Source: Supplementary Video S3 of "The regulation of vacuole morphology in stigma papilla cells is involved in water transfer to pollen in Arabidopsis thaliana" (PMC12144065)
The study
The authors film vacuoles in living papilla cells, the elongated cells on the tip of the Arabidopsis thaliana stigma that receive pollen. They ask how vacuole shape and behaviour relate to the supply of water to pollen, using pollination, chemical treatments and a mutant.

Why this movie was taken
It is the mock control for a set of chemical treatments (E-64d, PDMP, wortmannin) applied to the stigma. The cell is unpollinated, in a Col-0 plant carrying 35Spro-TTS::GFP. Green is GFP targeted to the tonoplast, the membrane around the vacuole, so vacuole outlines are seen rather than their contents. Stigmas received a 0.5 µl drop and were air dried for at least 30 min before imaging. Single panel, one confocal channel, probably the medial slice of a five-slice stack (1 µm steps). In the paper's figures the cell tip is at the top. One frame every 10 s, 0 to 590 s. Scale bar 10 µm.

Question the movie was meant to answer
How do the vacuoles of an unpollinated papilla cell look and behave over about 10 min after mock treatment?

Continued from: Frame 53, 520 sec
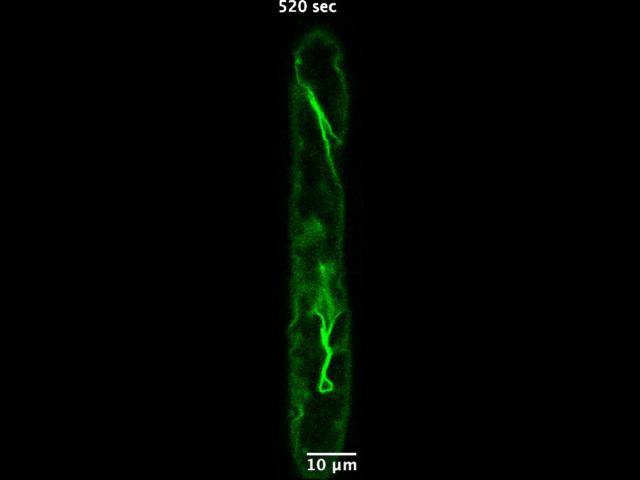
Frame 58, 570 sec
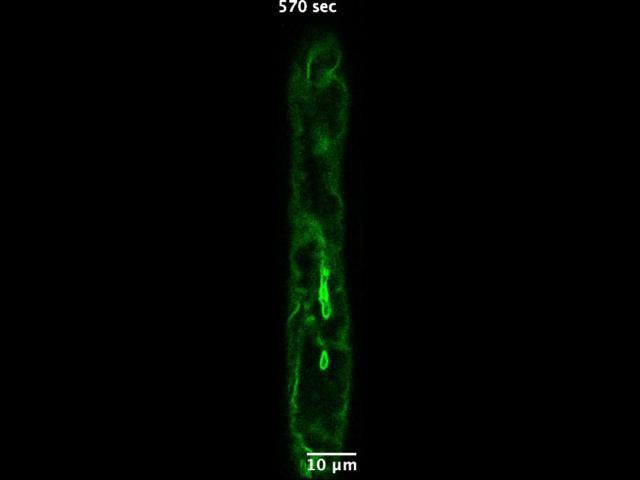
The papilla breaks its basal column of folded tonoplast into separate profiles and clears the bridge near the tip. The column keeps its length of about 27 µm to 530 s, but its blurred tipward part sharpens into a narrow hooked fold. By 550 s it has divided into a hairpin, a small fragment and a looped rod, and by 570 s the loop is a closed oval about 4 µm long. This could be fission into a bulb or small vacuole, but a thin neck outside this slice could still connect them.

Along the basal near flank, a membrane bundle appears at 530 s, runs tipward at roughly 0.5–1.2 µm/s between 540 and 560 s, then fades, consistent with actomyosin transport. Mid-cell, a diffuse patch sharpens into a dome over a rounded lumen, supporting my tilted-sheet reading at 520 s.

Near the tip, the bridge splits, blurs and disappears, partly perhaps by tilting out of focus, leaving a lumen about 6 µm wide enclosed at the apex. The apical membrane also dims at its edge and lies slightly farther baseward, so a small tilt or focus change there is likely. Elsewhere the outline holds.

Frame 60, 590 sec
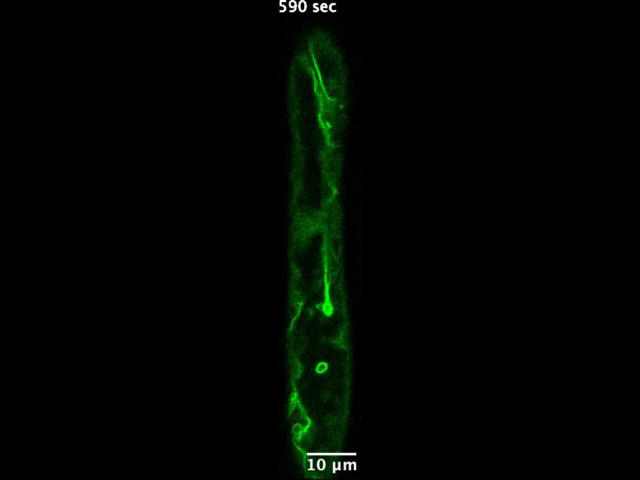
The papilla ends the movie still remodelling its tonoplast. Near the tip, a diffuse patch at 580 s sharpens by 590 s into paired membranes slanting about 20 µm from the apex. The bridge I described as disappearing at 570 s had therefore probably mostly tilted out of the slice.

At the base, the detached oval rounds into a ring about 2.5 µm across and then barely moves. This fits folded membrane relaxing once a pull is released. The ring is three to four times brighter than the flank tonoplast, as expected for multilayered bulbs, which a dimerising GFP fusion may promote (PMC4411111); a hidden neck remains possible. The hairpin shortens, then becomes a compact knob on a straight thread about 14 µm long, while its basal end hardly shifts. Actomyosin probably draws membrane tipward along the thread. On the basal near flank, a straight bundle becomes looped folds reaching about 8 µm farther tipward.

Over ten minutes, the unpollinated, mock-treated papilla keeps large lumens, and its profile area stays within about 4%, although the apical edge recedes about 1 µm in the last minute, perhaps by tilt. Rapid tonoplast movement here therefore requires neither pollen nor clear cell shrinkage, although actomyosin's role is untested in this movie.

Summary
The unpollinated papilla stores most of its water in large vacuolar lumens, while TTS::GFP reports the tonoplast and, indirectly, the cytoplasm pressed between its folds. At 0 s compact rings and ovals lie along the middle; by 10 s they have left the slice. A faint tip partition at 30 s is thickened by folded membrane at 40–50 s and clears by 100 s. Densely folded membrane then nearly vanishes from the tip half at 120–130 s and from the basal half after 140 s, while the flank tonoplast keeps its brightness, so bleaching or whole-cell defocus is an unlikely cause. Crossings re-form near the tip, with the basal half comparatively smooth until about 420 s. From about 380 s a broad, probably cytoplasmic bridge opens and moves baseward. By 470 s branched columns of folded tonoplast occupy both halves, and at 480 s they tighten into straight bundles. The basal column later breaks into separate profiles, ending at 590 s as a ring and a knob on a straight thread. Apparent speeds were mostly 0.2–0.9 µm/s, compatible with actomyosin transport, which this movie does not test. The profile area stayed within about 4%; only the apical edge receded, by about 1 µm in the last minute. Remodelling therefore needed no clear volume change.

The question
Partly answered. After mock treatment, this cell keeps large lumens crossed by changing strands, sheets, folds and ring-like profiles. Its tonoplast remodels throughout, often within 10 s (0–10, 460–480 s), in two busy phases (0–100 s, and from about 420 s with a peak at 470 s) separated by a calmer one in which only the tip half stays elaborate. It shows no sustained trend toward fragmentation or one smooth vacuole, and no obvious shrinkage. In the paper's Video S1, an untreated unpollinated papilla repartitions its vacuole about as much between frames, whereas the cell given 500 µM wortmannin (Video S6) changes much less and becomes speckled inside. That fits a mock procedure that leaves vacuole movement intact, but it compares single cells. One cell in one slice cannot separate all remodelling from focus change, show whether lumens connect, measure volume, or tell whether this motion affects water supply.

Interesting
First, bright membrane moves both ways: tipward at 130–150 s, baseward at 380–450 s. This could mean streaming lanes of opposite polarity. Moderately sure of the movement, unsure of the motor; test with an actin marker, faster volumetric imaging, and latrunculin B or myosin mutants.

Second, the basal column yields an oval by 570 s that rounds into a ring about 2.5 µm across by 580–590 s, then barely moves. At three to four times the flank brightness it fits a multilayered bulb, perhaps promoted by the GFP fusion (PMC4411111), better than a simple small vacuole. Confident that it rounds, not that it separated; test with z-stacks, a lumenal dye, a non-dimerising GFP and photobleaching to look for a connecting neck.

Third, crossings recur near the tip while the base is quiet, from about 140 to 420 s. In growing root hairs, strands are thought to deliver cytosol to the tip (PMC4411111), but papillae grow diffusely rather than at the tip (PMC12137461), so any delivery here might serve pollen reception instead. This is tentative, because local focus drift could mimic it; test with a cytosolic marker in many cells, before and after pollination.

